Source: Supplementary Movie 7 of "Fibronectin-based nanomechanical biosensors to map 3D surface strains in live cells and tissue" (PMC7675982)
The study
The authors print an ultra-thin lattice of fluorescently labelled fibronectin, lay it on the free upper surface of cells or tissues, and follow the displacement of its lines and crossing points as a readout of surface deformation.

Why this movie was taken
It is one of several fields of view of cultured human cardiomyocytes derived from HES3 embryonic stem cells (one figure legend says iPSC-derived), filmed to measure beating from mesh motion. Single greyscale panel: the bright lines are the Alexa-555 fibronectin mesh (designed as squares about 100 µm across with lines 10 µm wide). The cells under it are not labelled in this view, so they are seen only through the mesh. Wide-field fluorescence, 20x objective. The printed clock runs from 0.0 to 29.9 s over 300 frames, about 0.1 s apart. Scale bar 100 µm. Whether this field was beating spontaneously or electrically paced is not stated for this movie.

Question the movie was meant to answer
How does the mesh move over time across this field of view?

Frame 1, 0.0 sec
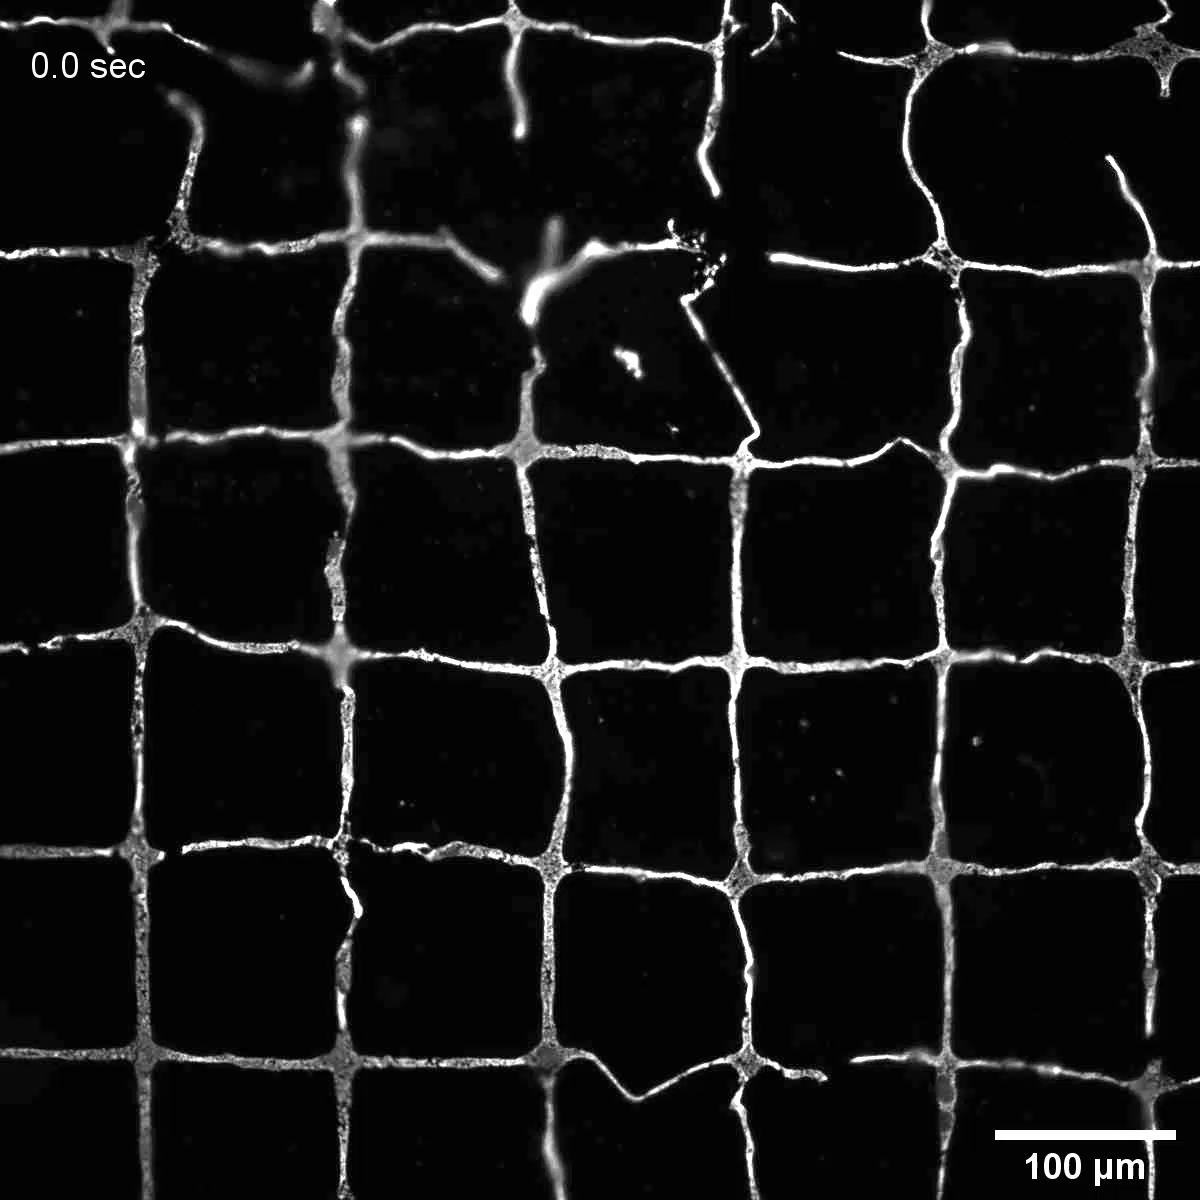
These are human stem-cell-derived cardiomyocytes, unlabelled here, carrying a fibronectin lattice on their free upper surface. In such cells, an action potential opens L-type calcium channels. The entering calcium triggers further release from the sarcoplasmic reticulum, and calcium binding to troponin lets myosin pull on actin until calcium is pumped away and the sarcomeres relax. Gap junctions can pass excitation between neighbours, and adherens junctions transmit their pull. Where fibronectin is held by the cells, probably through integrins linked to the cytoskeleton, its crossings should follow the surface: converging over shortening cells, separating over stretched ones. The experiment probes how that deformation varies across the field and through time.

The sheet is evidently covered by a mostly continuous mesh, whose spacing of roughly 110 µm stays close to the printed design. Many strands are wavy and thinner than printed, so the starting shape already includes distortion, from either transfer or earlier cell pulling. Toward the upper part strands are broken, and several are blurred, suggesting an uneven cell surface or mesh that has folded or lifted; free ends there may report cell strain poorly. One frame cannot tell whether the cells are relaxed or contracting, so it serves as a position reference, not a proven zero-strain state.

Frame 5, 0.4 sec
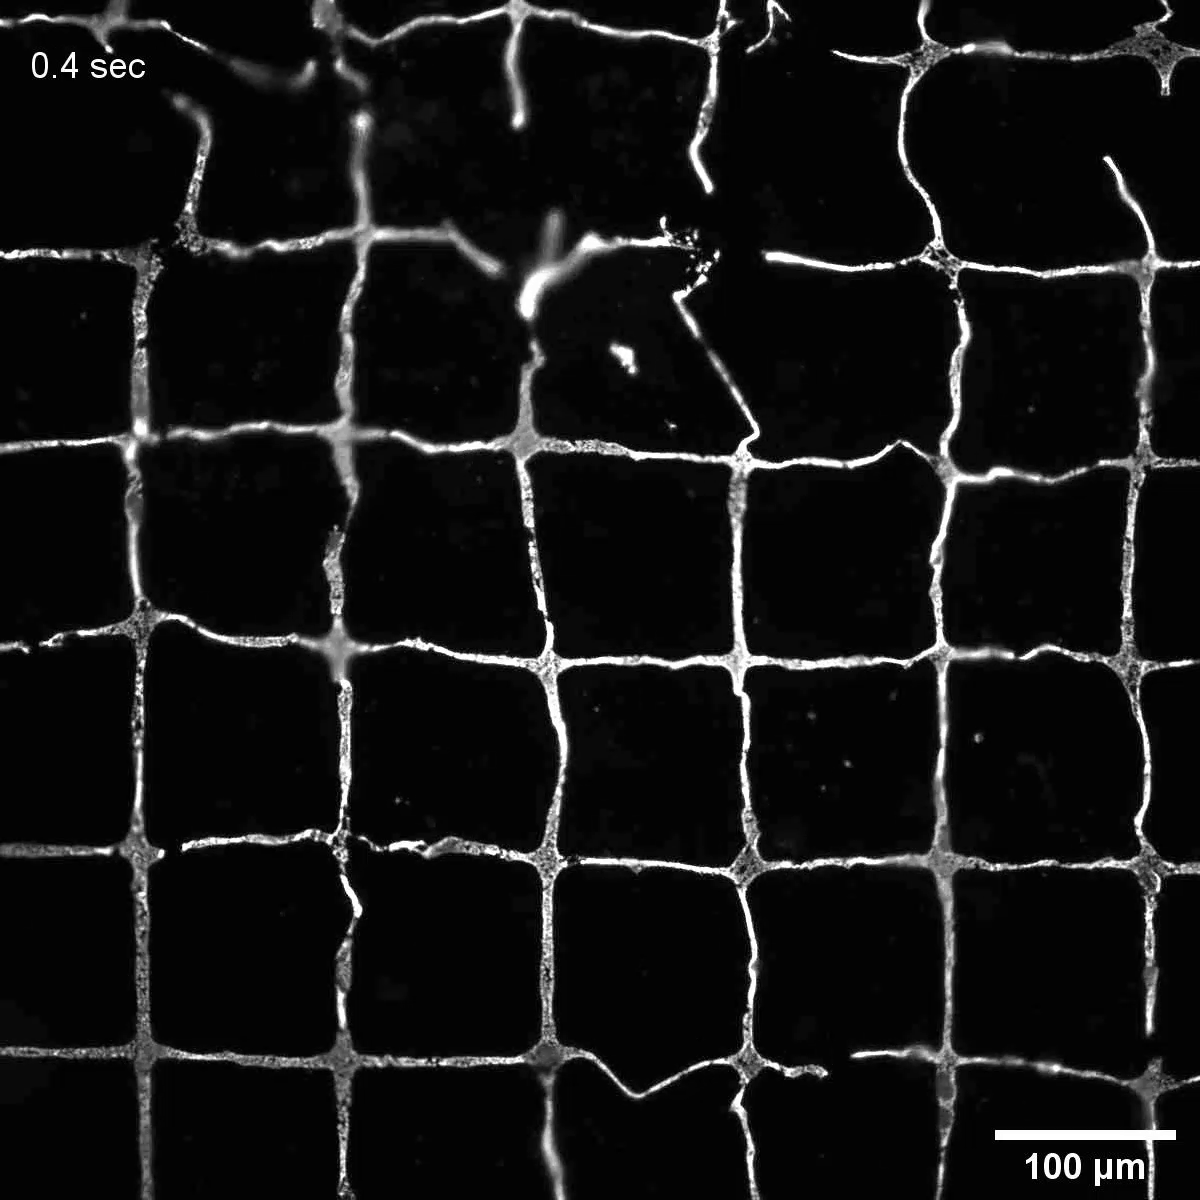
Two groups of cardiomyocytes probably act in turn here: cells under the centre let go, then others around the tear contract. For the first 0.3 s the movement is gradual and mainly central. Opposite corners of the central mesh square, its upper-left and lower-right crossings, move apart by 4–5 µm each, and the square's lower side widens from about 104 to 110 µm. Spreading from a common place is what release of an earlier contraction would produce, so the starting shape was probably not resting. Pulling from outside could do the same.

Between 0.3 and 0.4 s the upper field jumps. The intact crossing left of the tear moves almost 4 µm inward and upward, and the torn strand on its right leans left by about as much. Such an abrupt start fits excitation reaching a coupled patch whose myosin then shortens it. The lower-central crossing is drawn a further 3 µm, 8.4 µm in all, toward its almost stationary neighbour above; that strand kinks and its span shortens by about 5%, while the span below lengthens by 7%. The bottom row and far right move less than 2 µm, which rules out whole-field drift. Calcium is not seen, and loose ends may exaggerate strain.

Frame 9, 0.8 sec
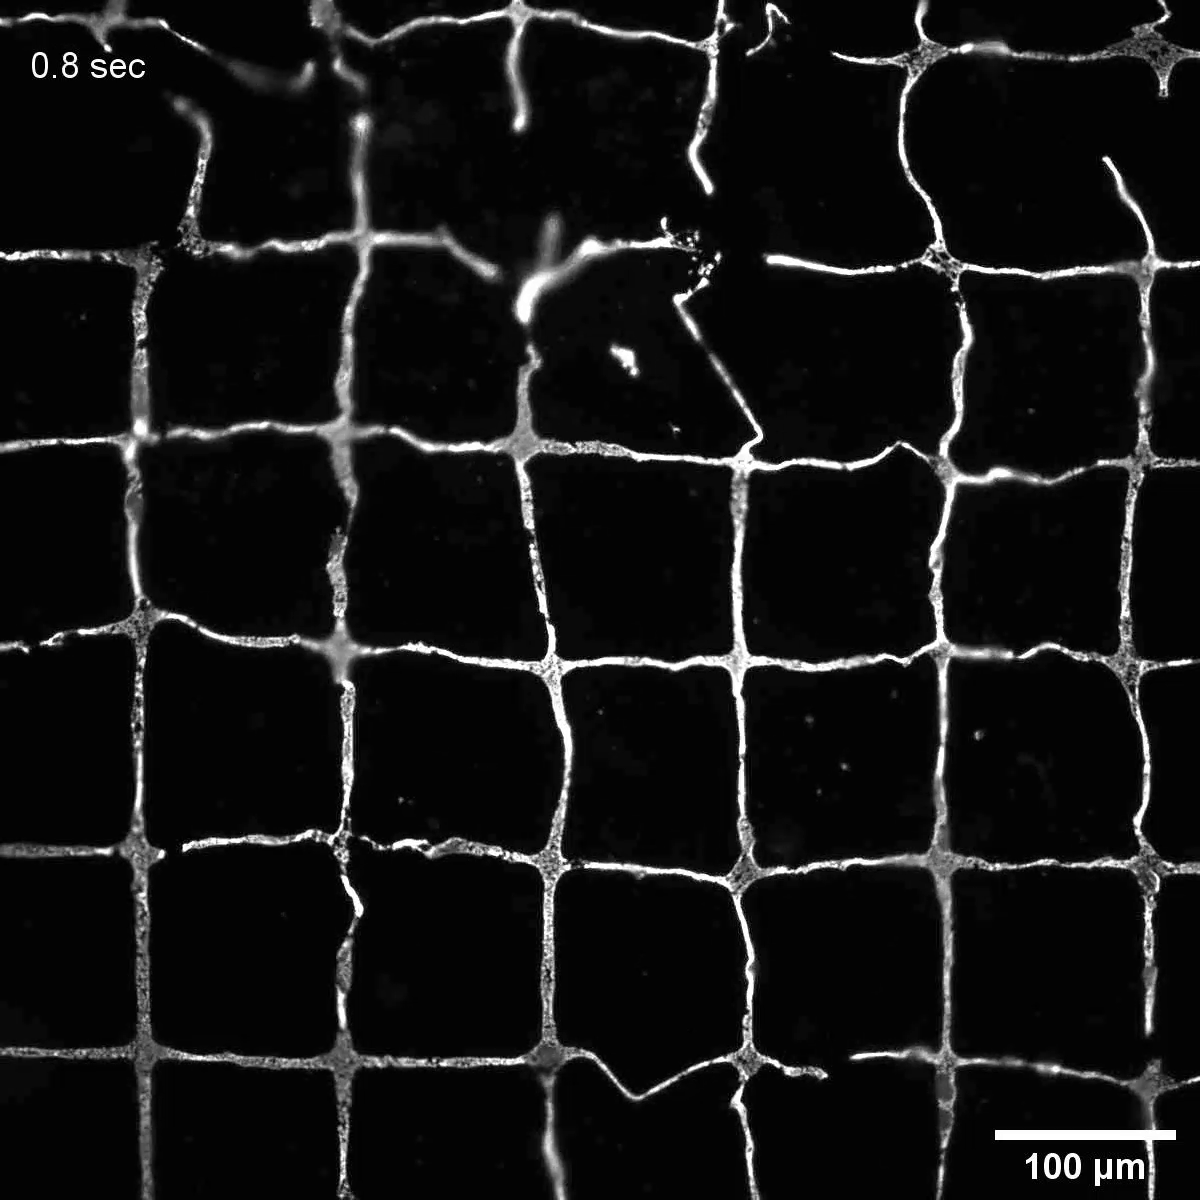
The cardiomyocytes around the tear reach peak shortening at 0.5–0.6 s and then begin to relax, while cells under the centre probably contract as well. The intact crossing left of the tear has moved nearly 6 µm by 0.6 s and is returning by 0.8 s; the torn strand on its right leans about 5 µm and eases in the same way.

The central movement is not simple release, because it starts while the tear group is still at its peak. The lower-central crossing moves about 5 µm back toward the lower edge and inward, recovering some 60% of its displacement. The upper-left corner of the central square meanwhile moves about 2 µm toward it, mostly by 0.6 s. The square's lower side shortens from 111 to 107 µm and the span below it from about 112 to 106 µm, while the span above lengthens from 112 to 116 µm and its kink straightens.

Crossings converging from several sides suggest myosin shortening cells near the square's lower side, working against the first pull. Recoil of stretched neighbours could contribute. The bottom row moves only 1–2 µm.

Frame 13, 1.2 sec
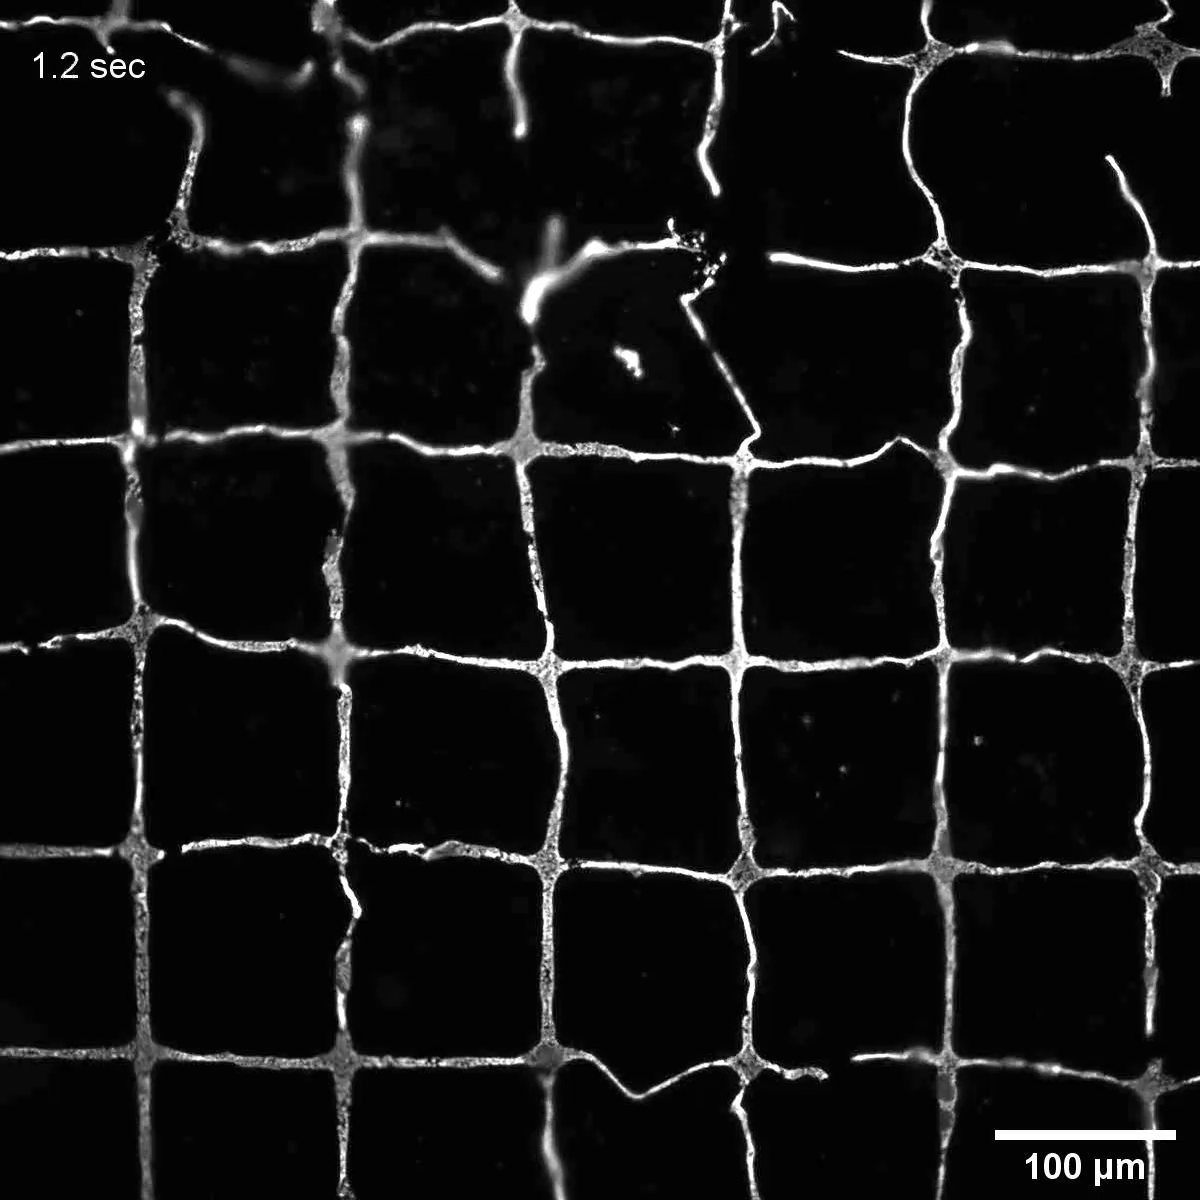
The cardiomyocytes around the tear finish relaxing while the central cells release and then start another contraction. The intact crossing left of the tear moves about 4 µm outward and is still by 1.1 s. The torn strand on its right and the hook drift the other way by 3–4 µm, so the surface across the tear widens from about 180 to 187 µm. The left-hand neighbours move back too, by up to 3 µm. Opposed motion fits falling cross-bridge force as calcium is returned to the sarcoplasmic reticulum by SERCA and expelled by sodium–calcium exchange, with titin, matrix and stretched neighbours probably restoring length. Recoil of loose mesh could add to it, but intact crossings move as well.

The central patch does not rest. By 1.0–1.1 s the lower-central crossing rises nearly 3 µm and the lower side of the central square widens from 107 to 110 µm, as its cells let go. At 1.2 s both reverse: the crossing turns back by about 2 µm and the side begins to narrow. Because the tear group is now still, this new movement is unlikely to be delayed relaxation of the first pull; the central cells are probably being activated again.

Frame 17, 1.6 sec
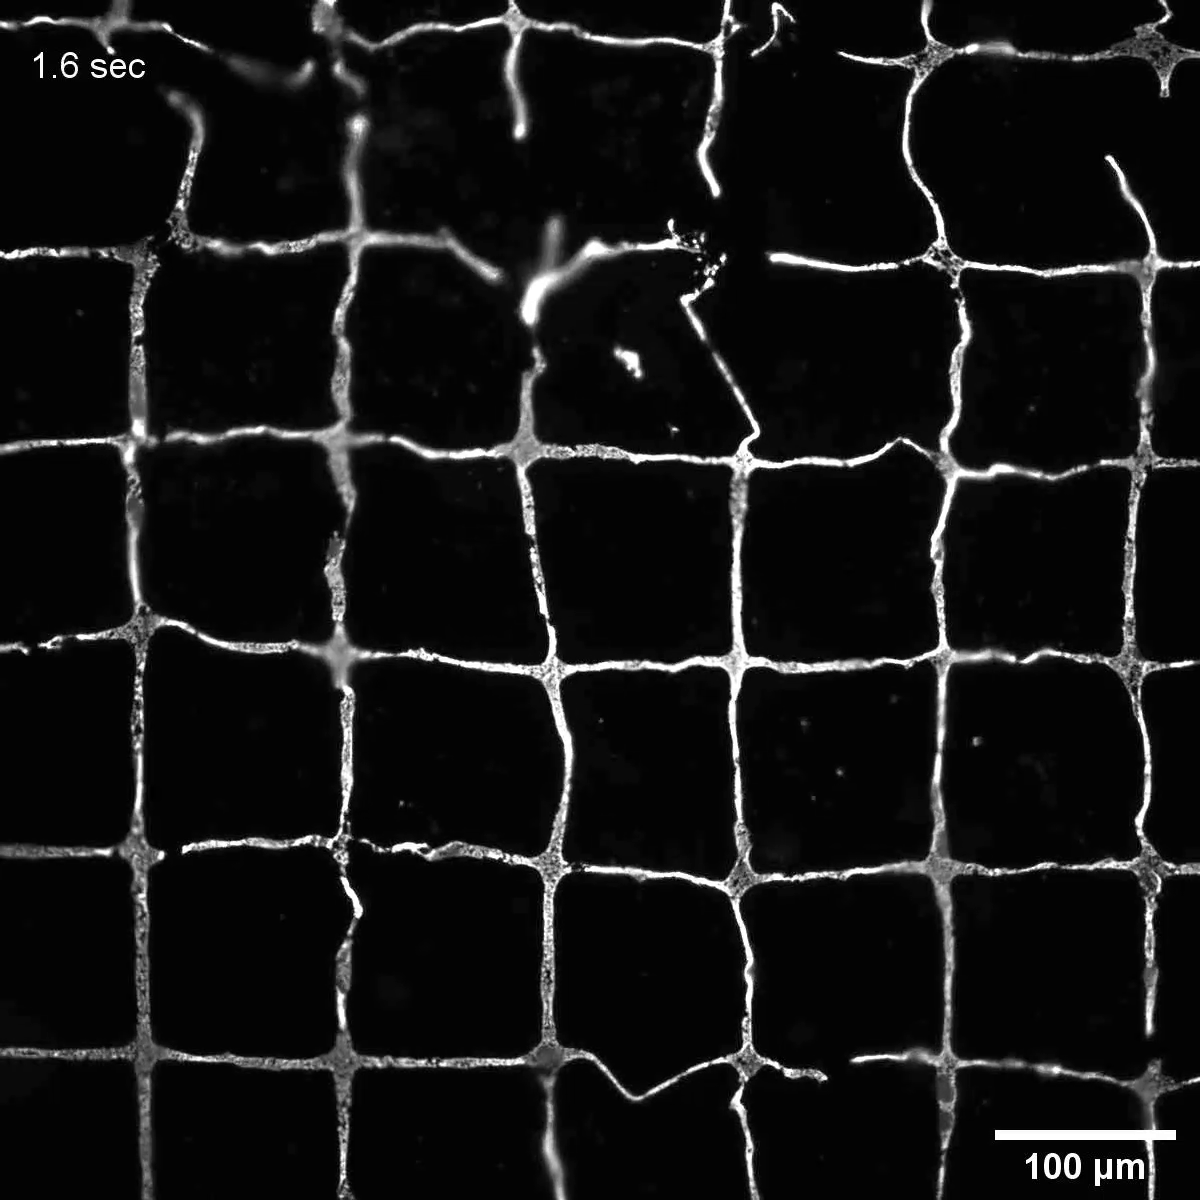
The central cardiomyocytes contract again, this time while the tear group stays still. Between 1.2 and 1.4 s the lower-central crossing moves about 4.5 µm down and inward, and the opposite, upper-left corner of the central square moves about 4 µm down and inward to meet it. The square's lower side shortens from 108 to below 104 µm, while the span above the lower-central crossing lengthens from 115 to 118 µm and the span below it shortens from 109 to 104 µm.

This is better explained by active shortening near the square's lower side than by late release: crossings from several sides converge within 0.2 s, and the strands around the tear, where the first pull was strongest, barely move. It comes about 0.8 s after the previous central contraction, so these cells seem to be excited twice for one contraction of the tear group. Calcium and voltage are not seen, so a mechanical rebound is not fully excluded.

By 1.6 s the central cells are beginning to release. Nearly every crossing now lies within about half a micrometre of its place in the first frame, so the movie probably opened at this same moment of the cycle, with the centre still partly contracted. The bottom row shifts only 1–2 µm.

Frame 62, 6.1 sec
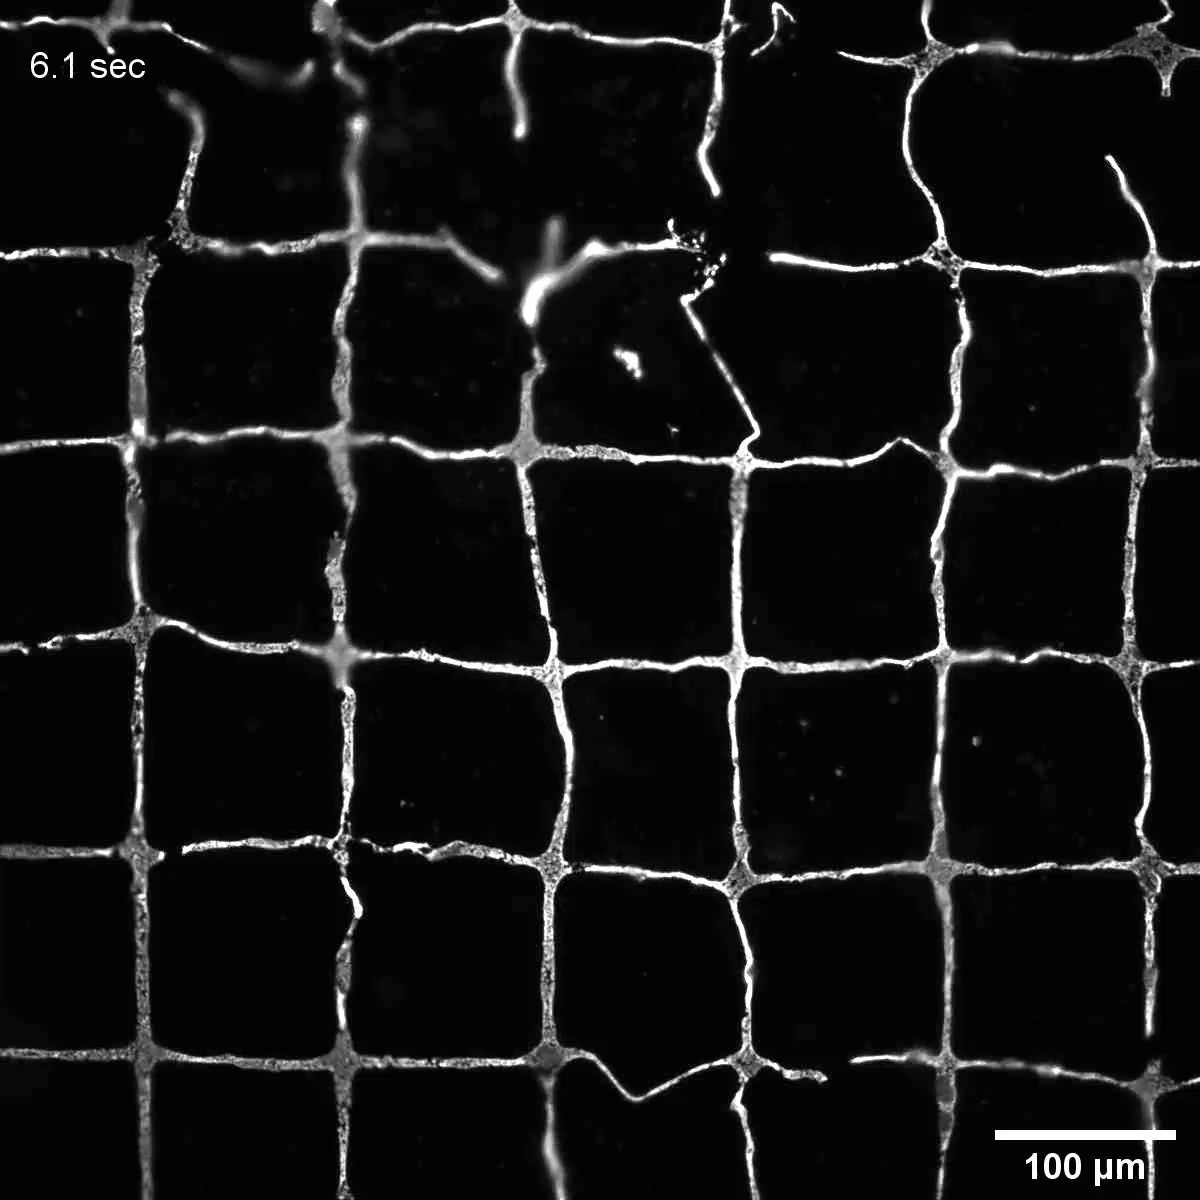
The cardiomyocytes keep two rhythms in step. The tear group contracts three more times, starting near 1.9, 3.5 and 5.0 s, or about every 1.5 s (39 per minute). Each time the torn strands on the right lean left by about 5 µm and the crossing on the other side moves inward by nearly 6 µm, and both have largely recovered within 0.7 s. The central cells contract twice as often, about every 0.77 s: once slightly after each start around the tear and once between, when the tear group is still.

At 6.1 s the sheet is therefore not at rest. The central cells have just contracted, with the lower side of their square about 104 µm long, and the crossings lie within about 1 µm of their 1.6 s positions because both frames catch nearly the same phase. The tear has not visibly grown, so the fibronectin is still anchored and the surface recovers elastically, probably through titin, junctions and matrix.

A two-to-one ratio could arise if cells near the tear are refractory, or too weakly coupled, to follow every central excitation, or if two pacemakers have locked together. The mesh cannot separate these, and a regular rhythm does not show whether the tissue is paced.

